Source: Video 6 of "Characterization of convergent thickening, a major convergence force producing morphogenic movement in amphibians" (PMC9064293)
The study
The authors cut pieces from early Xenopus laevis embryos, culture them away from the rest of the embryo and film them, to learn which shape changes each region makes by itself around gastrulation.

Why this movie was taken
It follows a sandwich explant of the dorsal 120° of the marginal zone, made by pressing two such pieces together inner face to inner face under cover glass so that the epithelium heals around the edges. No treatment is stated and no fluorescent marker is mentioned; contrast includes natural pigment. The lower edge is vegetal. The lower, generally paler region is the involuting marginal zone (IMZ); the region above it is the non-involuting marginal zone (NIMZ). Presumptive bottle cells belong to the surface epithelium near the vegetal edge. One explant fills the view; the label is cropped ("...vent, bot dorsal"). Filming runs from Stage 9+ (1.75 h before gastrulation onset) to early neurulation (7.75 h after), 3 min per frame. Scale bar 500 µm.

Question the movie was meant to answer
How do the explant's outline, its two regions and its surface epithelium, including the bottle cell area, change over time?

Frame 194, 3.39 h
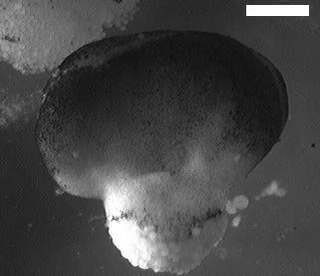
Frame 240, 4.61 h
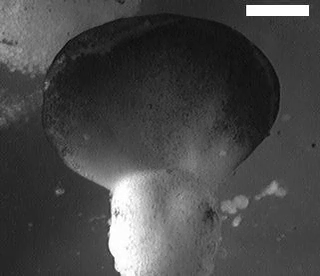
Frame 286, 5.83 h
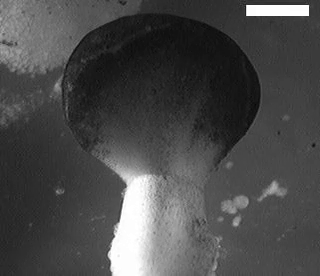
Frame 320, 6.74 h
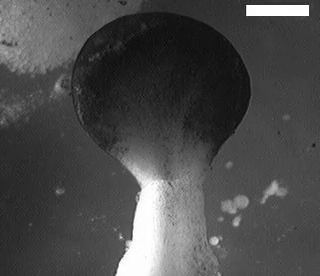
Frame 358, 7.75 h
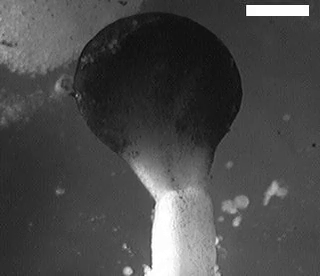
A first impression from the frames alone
NIMZ convergent extension starts beside the IMZ and travels animally. Seen: the vegetal NIMZ begins to narrow at about 3.5 h while the animal part is still broad. The shoulders become a funnel by 5.83 h, and midline lengthening reaches the middle NIMZ only by 6.7-7.75 h. Known: mediolateral intercalation drives neural convergent extension, and planar signals from mesoderm can pattern it. Inference: a signal or a mechanical pull from the IMZ could set this order, or the NIMZ could carry its own timed gradient. The background does not explain a progression inside an isolated explant.

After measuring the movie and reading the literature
Neural-side narrowing is graded; no wave here
In this frog explant the future neural side narrows most beside the mesoderm and least far away, but all levels speed up at nearly the same time, so the apparent spread here is mainly a difference in strength; three of four other dorsal explants do show a delay.

The decisive tests, cutting the dorsal NIMZ from the IMZ and following labelled cells, cannot be run on these movies, and the timing result below is not shared by all explants.

The first reader saw the dorsal NIMZ narrow beside the IMZ at about 3.5 h, form a funnel, and lengthen in its middle only late, and read this as convergent extension travelling animally.

The shape change is real. Tracking the pigmented tissue itself, the strip beside the border narrows to about 0.3 of its width by 7.7 h, the middle to about 0.5 and the more animal part to about 0.7. The same vegetal-high gradient appears in 5 of 5 dorsal-containing explants.

The travelling onset is not supported in this movie. Every level reaches half of its own peak rate at 4.38-4.55 h, while peak rate falls from 45 to 17 % per hour. The lag over about 600 um is 0.08 h, with an interval including zero, and the method recovers imposed lags of 0.4 h and more. A fixed threshold, and the moment of first narrowing, do come earlier beside the IMZ by 0.4-0.8 h. This is expected when a weaker process starts from a tissue still widening, and it is probably what the eye saw. The middle NIMZ does not lengthen late: only the vegetal strip elongates, 2- to 2.6-fold, while the middle and animal parts hold or lose length and lose projected area. Rounding would explain that, but thickness was not measured; the paper's fixed explants show NIMZ thinning to about 3 h and a thin centre at Stage 12.

Other dorsal explants limit the conclusion. One of four also lacks a lag (giant without bottle cells); three lag by 0.4, 0.8 and 1.1 h. So near-synchrony holds in 2 of 5, and a spreading onset remains possible in the others. Ventral and ventralized explants, one each, show weak NIMZ convergence although their IMZ narrows strongly. This suggests that pull alone is too weak, without proving it.

The paper names this movement as convergent extension of posterior neural tissue, and its figures draw a narrow neural neck below a broad head, without plotting strain against distance. Restriction of neural convergent extension to the posterior plate is published, and so is a planar polarity cue from the blastopore lip.

My reading is an ordinary graded posterior neural convergent extension. In this movie the claimed wave is mostly a difference in strength, about 70% likely. The cause is untested.

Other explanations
1) True animalward progression of onset: not in Video 6, where a 0.4 h lag would be recovered, but 3 of 5 explants lag by 0.4-1.06 h. A planar PCP cue travelling posterior to anterior is published. About 15% for Video 6, about 45% as a tendency in dorsal explants.
2) Passive pull by the narrowing IMZ: predicts simultaneous, distance-decaying strain, so it fits Video 6 timing. Ventral-type explants suggest pull alone is too weak (rates 3-17 versus about 40-54 %/h peak), but n=2 and sizes differ. About 25% as a major contributor; it can coexist with the best explanation.
3) Rounding after early spreading: fits simultaneous ML and AP shrinkage of the animal NIMZ, not the 2-2.6x vegetal elongation; thickness is untested.
4) Visual illusion: a weaker process with the same timing crosses a visible threshold later, and tissue flows into the neck. Supported by the 10 %/h threshold slope of +1.24 h/mm against +0.09 h/mm for half-peak.
5) Tracker smoothing making false synchrony: rejected by synthetic waves.

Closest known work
PMC9340557 (opened, passages), nearest: Xenopus CE restricted to the posterior hindbrain-spinal cord plate while the anterior plate keeps its shape. Same restriction; differs by whole neurula and later stage.
PMC8325942 (opened, passages): neural plate PCP appears posterior to anterior (stages 12.5-16) and needs a planar cue from the dorsal blastopore lip. Same proposed direction and source; differs by measuring protein polarity, not explant strain.
PMC9064293 (source, opened): same explants and movement, no strain-distance timing.
PMC5896886 (opened, passages): giant sandwiches, posterior neural CE occurs in explants.
Keller & Danilchik 1988 and Keller et al. 1992 are cited there but were not read. Left as new: only the timing measurement in Video 6, not consistent across explants.

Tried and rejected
Fixed threshold as evidence of a wave: shifts with amplitude alone. Baseline-corrected half-rise and cross-correlation lag: unstable, reverse in Video 6, and disagree within Video 24 (0.10 h/mm versus half-peak 4.55 h/mm; cross-correlation 95% -0.62 to 1.18), so not used for a reversed wave. Most animal rows (y=60-75) have forward-backward error of about 4-5 px; conclusions rest on y>=90. Video 7 upper NIMZ leaves the frame. Half-peak times in Videos 8 and 3 are not meaningful at low rates. A check returned nothing; rerun as a check. Cannot be run: cutting dorsal NIMZ from IMZ at 2, 3.5 and 5 h, cell labelling, thickness. Video 9 (isolated NIMZ) is ventral and was not opened.

